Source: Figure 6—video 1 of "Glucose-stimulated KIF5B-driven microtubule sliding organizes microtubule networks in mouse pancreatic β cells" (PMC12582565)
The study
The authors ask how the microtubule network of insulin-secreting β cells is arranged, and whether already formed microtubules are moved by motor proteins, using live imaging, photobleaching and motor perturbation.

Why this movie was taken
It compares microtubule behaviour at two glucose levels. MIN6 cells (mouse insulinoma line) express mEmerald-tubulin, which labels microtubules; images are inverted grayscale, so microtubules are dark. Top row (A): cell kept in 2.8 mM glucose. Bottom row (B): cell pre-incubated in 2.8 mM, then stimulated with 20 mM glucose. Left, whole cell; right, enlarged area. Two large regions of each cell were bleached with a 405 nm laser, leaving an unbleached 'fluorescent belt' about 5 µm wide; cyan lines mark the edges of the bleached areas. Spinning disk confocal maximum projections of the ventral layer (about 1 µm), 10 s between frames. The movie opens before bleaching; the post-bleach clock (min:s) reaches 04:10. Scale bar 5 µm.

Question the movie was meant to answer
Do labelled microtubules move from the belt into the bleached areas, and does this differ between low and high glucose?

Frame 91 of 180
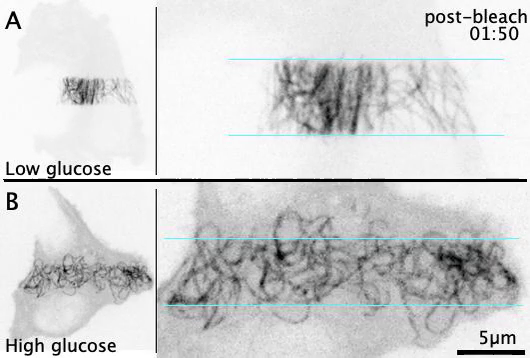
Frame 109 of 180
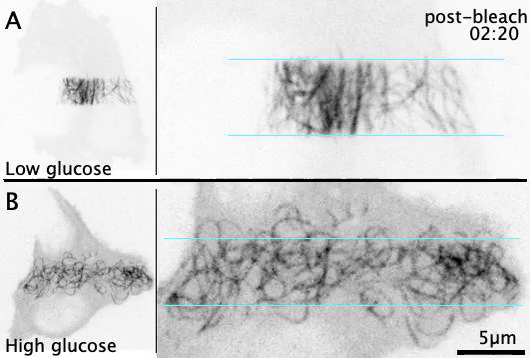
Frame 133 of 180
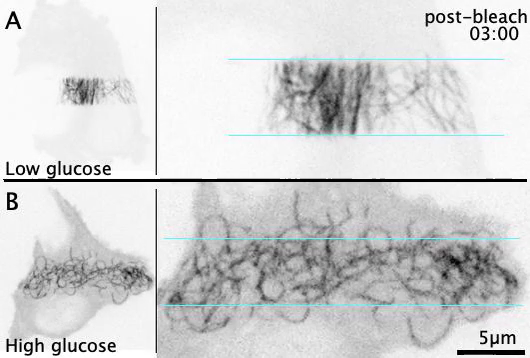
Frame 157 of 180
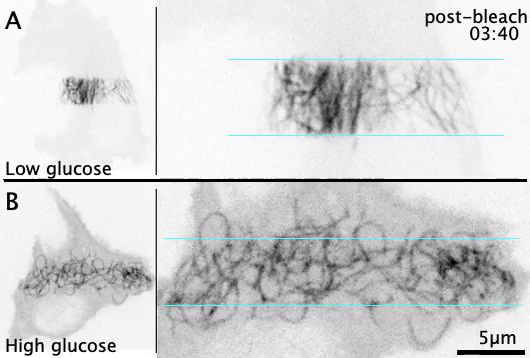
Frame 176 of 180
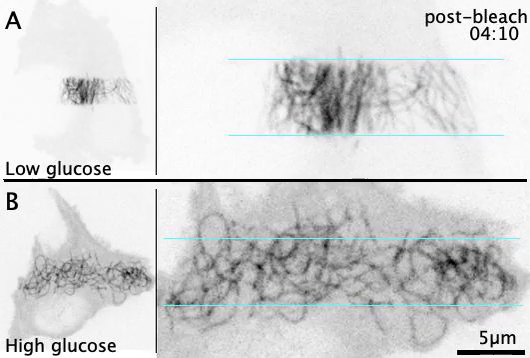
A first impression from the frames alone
A comb of short, nearly straight labelled microtubules stays parked for about two minutes while arches around it keep changing. Seen: from about 02:00 several short labelled pieces stand side by side roughly perpendicular to the belt, joined at 02:30 by a straight filament about 3 µm out. They stay near the same places to 04:10 while the arch below them swells and flattens. Some seem to rise from a shared oblique filament, like prongs. Known: sliding filaments keep moving while motors engage them. Inference: exported polymer may be caught on fixed sites such as cortical anchors or bleached, invisible microtubules, so delivery ends in capture. The prongs could also be side branches or crossings, but branches newly built from largely bleached tubulin should be dim.

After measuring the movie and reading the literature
Some exported microtubule pieces stop and stay
In one glucose-stimulated insulin-secreting cell, four short microtubule segments that had left the labelled zone stayed within about 0.7 µm for 100-140 seconds, but several nearby arches were just as still, and whether anything holds them was not tested.

The question was whether microtubule pieces pushed out of the fluorescent belt stop, and whether they are captured. Capture could not be tested directly: these files hold no anchor label, no second microtubule colour, no fast z-stacks. The one available test, overlap of the prongs with filaments visible before bleaching, gave no support (percentiles 0.77, 0.00, 0.27, 0.04).

The stopping is seen in one high-glucose cell. In the 26 distinct post-bleach images, four of four short upright segments stayed within 0.35-0.67 µm for 100-140 s, SD 0.09-0.16 µm. Three do so clearly; the fourth fades at 200 and 240 s, and another creeps by 0.5 µm. The same measurement records a hairpin moving 1.7 µm and the arch below the comb falling 1 µm.

The contrast drawn by the first reader is too sharp. Two arches below the belt stayed as still or stiller, one with SD 0.03 µm over 170 s. Ridge survival also goes against anything special about the comb: in its whole zone it is at chance after 100 s (0.08 against 0.10), and among prongs alone 0.24, while below the belt it is 0.48. That measure is weak with few pixels, but it does not help the claim.

The origin is suggestive. P0 appears in one 10 s step as a small loop vanishes, P3 lies on a limb of a collapsed hairpin, and P1 stands above a long-lived belt filament. Contrast resembles exported arches, not dim new polymer. I read the prongs as distal parts of exported filaments resting after a bend relaxed, with some part of each held: about 50%. Filaments merely disengaged from motors in crowded cytoplasm would look much the same: about 30%.

Repetition is thin. Of three other exporting cells examined, one (KIFDNmut) has one clean stationary prong; its other pieces moved 8-10 px. The hook in the scrambled control drifted 16 px before settling, and the Fig 3 control was judged by eye. Kinesin-blocked and low-glucose cells export too little to serve as negatives.

Fig 6B2 places an arrow on this region at 300 s, labelled only as displaced microtubules. Figs 1, 3 and 7 and the passages read say nothing found on dwell or capture. Transient pinning with bend relaxation is already described in LLC-PK1 cells, dynein-dependent and usually under a minute. What remains is a longer rest seen in one β-like cell, with the cause unknown.

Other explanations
Exclusive shares with the 50% above.
1. No holding at all: filaments disengaged from motors and resting in crowded cytoplasm, about 30%. For: still arches too; the paper finds roughly a third of lattice marks stationary over 5 s even in high glucose (Fig 6G). Against: neighbouring arches move; not separable here.
2. New plus-end growth or side branches, about 8%. For: no growth marker; a 2 µm extension in 10 s is possible at ordinary growth rates (general knowledge). Against: contrast like exported arches; P0 appears as a loop vanishes.
3. Different filaments passing the same places, or pieces of longer filaments dipping through the 1 µm projection, about 10%. For: P3 gaps, 10 s sampling. Against: P0-P2 continuous in kymographs.
4. Display or drift artefact, about 2%: drift at most 0.5 px per step.
Within the 50%: capture on specific cortical anchors is untested; capture on bleached microtubules gains no support (pre-bleach percentiles 0.77, 0.00, 0.27, 0.04), a weak test because the network may have changed. Severed fragments are possible under any of these: P3 and late P0 look detached, but loss of focus looks the same.

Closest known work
Nearest, opened: PMC4790857. In LLC-PK1 cells transported segments push toward stationary pinning points, typically under 1 min, and bends relax on release. Same: moving contour, stationary part, bend relaxation. Differs: dynein-dependent, epithelial, marked along the filament. Left as new: rests of 100-140 s of exported segments in one high-glucose MIN6 cell; pinning itself is not shown here.
PMC8253823 (opened): katanin release and Patronin capture in fly salivary placode; a similar release-and-capture idea, different array, no sliding export.
PMC4739764 and PMC8896832 (not opened, abstracts only): cortical dynein and microtubule sliding in fly neurons and ovary.
PMC12582565 (source, opened): kinesin-1 sliding itself.

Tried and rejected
Duplicate frames inflating persistence: used the 26 unique images. Drift: at most 0.5 px per step. Prongs on filaments visible before bleaching: no enrichment. Prong positions reused from earlier arches: percentiles 0.68, 0.88, 0.12, 0.89 for 10-80 s, not significant. Prongs uniquely persistent: rejected, two lower arches are as steady or steadier and ridge survival is higher below the belt. Repeat in all FRAP movies: narrowed, only one other track is clean.

